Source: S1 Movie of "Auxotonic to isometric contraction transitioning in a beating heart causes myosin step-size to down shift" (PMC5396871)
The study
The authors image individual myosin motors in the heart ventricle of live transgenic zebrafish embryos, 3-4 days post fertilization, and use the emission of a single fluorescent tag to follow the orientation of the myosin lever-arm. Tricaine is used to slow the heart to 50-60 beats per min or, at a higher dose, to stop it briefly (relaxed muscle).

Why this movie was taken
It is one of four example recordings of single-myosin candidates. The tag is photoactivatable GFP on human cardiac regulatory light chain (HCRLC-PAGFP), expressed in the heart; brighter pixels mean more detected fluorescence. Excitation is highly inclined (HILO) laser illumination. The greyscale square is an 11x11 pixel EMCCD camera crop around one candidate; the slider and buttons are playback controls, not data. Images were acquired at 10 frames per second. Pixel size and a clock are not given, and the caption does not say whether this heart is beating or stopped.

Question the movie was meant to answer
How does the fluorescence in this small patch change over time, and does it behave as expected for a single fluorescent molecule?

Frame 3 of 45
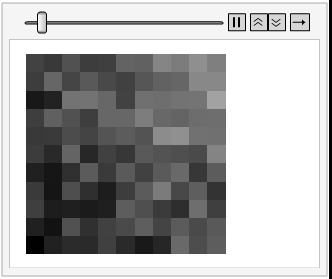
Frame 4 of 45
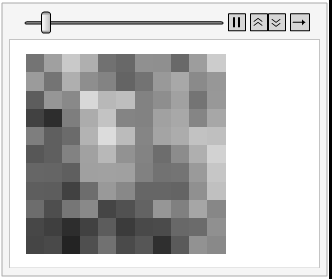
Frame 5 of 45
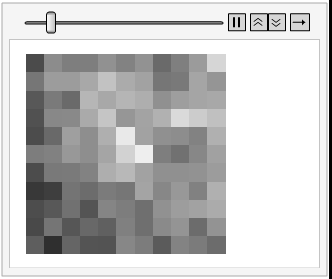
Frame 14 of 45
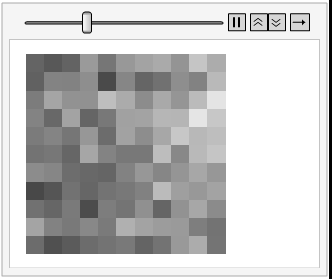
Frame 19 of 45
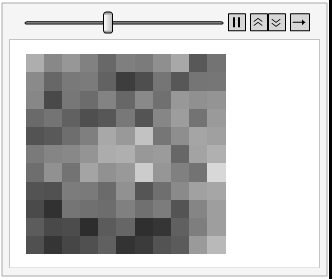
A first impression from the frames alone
Local losses and patch-wide dips look like one brief movement sampled at different phases. The notes list patch-wide dips in frames 3, 7, 18, 22, 29, 33 and 44, and local or partial losses near 14, 25, 36-37 and 40. I fitted one period of 41/11 = 3.73 frames from frame 3 to frame 44 and compared each event with its predicted moment. Patch-wide dips fall from about 0.1 frame before to 0.4 frame after it. Losses with little general dimming (14, 25, 36, 40) fall about 0.2-0.5 frame before it. Partly dim frame 37 falls half a frame after. The 'skipped' cycle is predicted at 10.45, midway between two exposures, so a brief event there would be diluted. Event type is thus largely predicted by sampling phase: the centre leaves first, the tissue darkens next, and the glow returns about 0.6-1.1 frames after. A random dark state of one fluorophore would not produce this order. The inference is a short, repeatable wall movement, with no need for a separate cause for each event type. Only 12 cycles were sampled and the phase was fitted afterwards.

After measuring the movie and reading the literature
A heartbeat, not blinking, darkens this heart patch
In 11 of 12 predicted beats the bright spot loses its contrast, and in 7 of them the whole patch darkens as well, at times that fit a moving heart wall caught at a different moment of each beat rather than a blinking molecule.

The wall movement that would explain this clip was not itself imaged, and the raw stack with time stamps is not available. The cause is therefore inferred. One expected check also failed: putting S2's frames back at their inferred original positions did not improve its background fit. The order 'centre first' did not repeat in S2 either.

What is seen is firm. A dip template fitted to the background pixels, without the spot, predicts 12 cycles in S1. The patch goes dark in 7, the centre alone is lost with little or partial dimming in 4, and only a weak loss appears in 1. Background falls from 132 to 83 grey levels and the centre from 166 to 67. Each half of the clip predicts the dips of the other (p=0.014 and 0.0004), so the period was not an accident of choosing events.

The clock needs care. At 10 images per second the period would be 161 beats per minute, above both the 50-60 stated for these hearts and the untreated 108-118. The playback slider moves in quantised jumps, so the clip probably shows only some of the recorded images. S1 fits 106 or 150 images, giving 68 or 48 beats per minute; S2 fits 121, giving 48. Restoring the order tightens the S1 background curve with three harmonics (R2 0.76 to 0.84-0.86), more weakly with two. Time-reversed aliases fit less well.

The best account is heart wall moving through focus or the light sheet once per beat. Random dark states cannot dim the whole patch on schedule, and lamp flicker would not remove the spot while its surroundings stay bright. Whether the centre truly leaves first remains open. In S1 the lead is 0.3 image with an interval touching zero, and background at matched phase does not differ (p=0.20). A focused spot should in any case lose contrast before a diffuse glow.

S2 partly repeats the loss: 8 of 10 predicted cycles for the centre, 5 of 10 for the background. S3 shows none and S4 is unclear, but half-size dips would often be missed there.

The paper already reports about six sharp and four blurred images per beat. Its intensity traces in S1 File could not be opened and probably plot this clip. Optical gating of a moving heart is established (PMC4263077). What remains is practical: treat these clips as possibly gapped, and do not read the flicker as blinking.

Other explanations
1) Random dark states of one fluorophore: cannot dim all 121 pixels or keep a period that one half of the clip predicts in the other; below 0.02 for the periodic dips. Slow activation or bleaching could lie on top: in-focus contrast 43 in frames 8-34 against 23 elsewhere, boxcar search p=0.12, not shown.
2) Periodic laser or shutter flicker: should scale centre and border together. Frames 14, 25 and 36 lose the spot with background at 133-148. Dip/normal ratios run from about 0.3 in the centre to 0.8 upper right, but camera offset is unknown. About 0.04.
3) Beat-linked lever-arm rotation changing dipole brightness: could affect the spot, not the patch; about 0.03 as main cause.
4) Display scaling or splicing: no duplicates, minima and maxima vary by frame; below 0.02.
5) A true 161/min beat with every image shown: still wall motion, but contradicts the paper's rate and the slider lattice; about 0.15, raised because the S2 background refold did not support skipping.
6) Time-reversed alias, which would reverse the order: lower R2 at N=106, 150 and 194; about 0.05.

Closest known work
Nearest: PMC5396871 (source, opened): the same in-focus/blurred cycle in words and the use of brightness for phase; left as new are only the fold of this clip, the likely skipped images and the uncertain order. PMC4263077 (opened at selected passages): optical gating review; heart motion blurs images and frames from different beats can be matched by phase; no single-molecule spot. PMC4892436 (opened at selected passages): same group, single PAGFP-myosin in zebrafish trunk muscle at 0.5-1 Hz; no beating wall. Not opened, title and abstract opening only: PMC8771564 (ratio imaging cancels motion artifacts in zebrafish larva heart); PMC6224482 (motion artifact tracking in optical mapping); PMC5936712 (same group, in vitro).

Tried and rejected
Separate cause for each event type: not needed, one curve fits. Period near 11 frames as the basic cycle: lower fit. Spot sliding to the upper right before the dim in S1: suggested by binned averages, p=0.19 and 0.34; the same measure gave p=0.009 in S2, not followed further. Bleaching or activation step: p=0.12. Exact S1 image count: unresolved. Centre-first as a general rule: not repeated in S2. S2 background refold: no gain. My earlier alias range of 0.35-0.45 was too narrow; calls show 0.21-0.67. The first reader's 'diluted' event near 10.45: if images are skipped it could be missed instead.

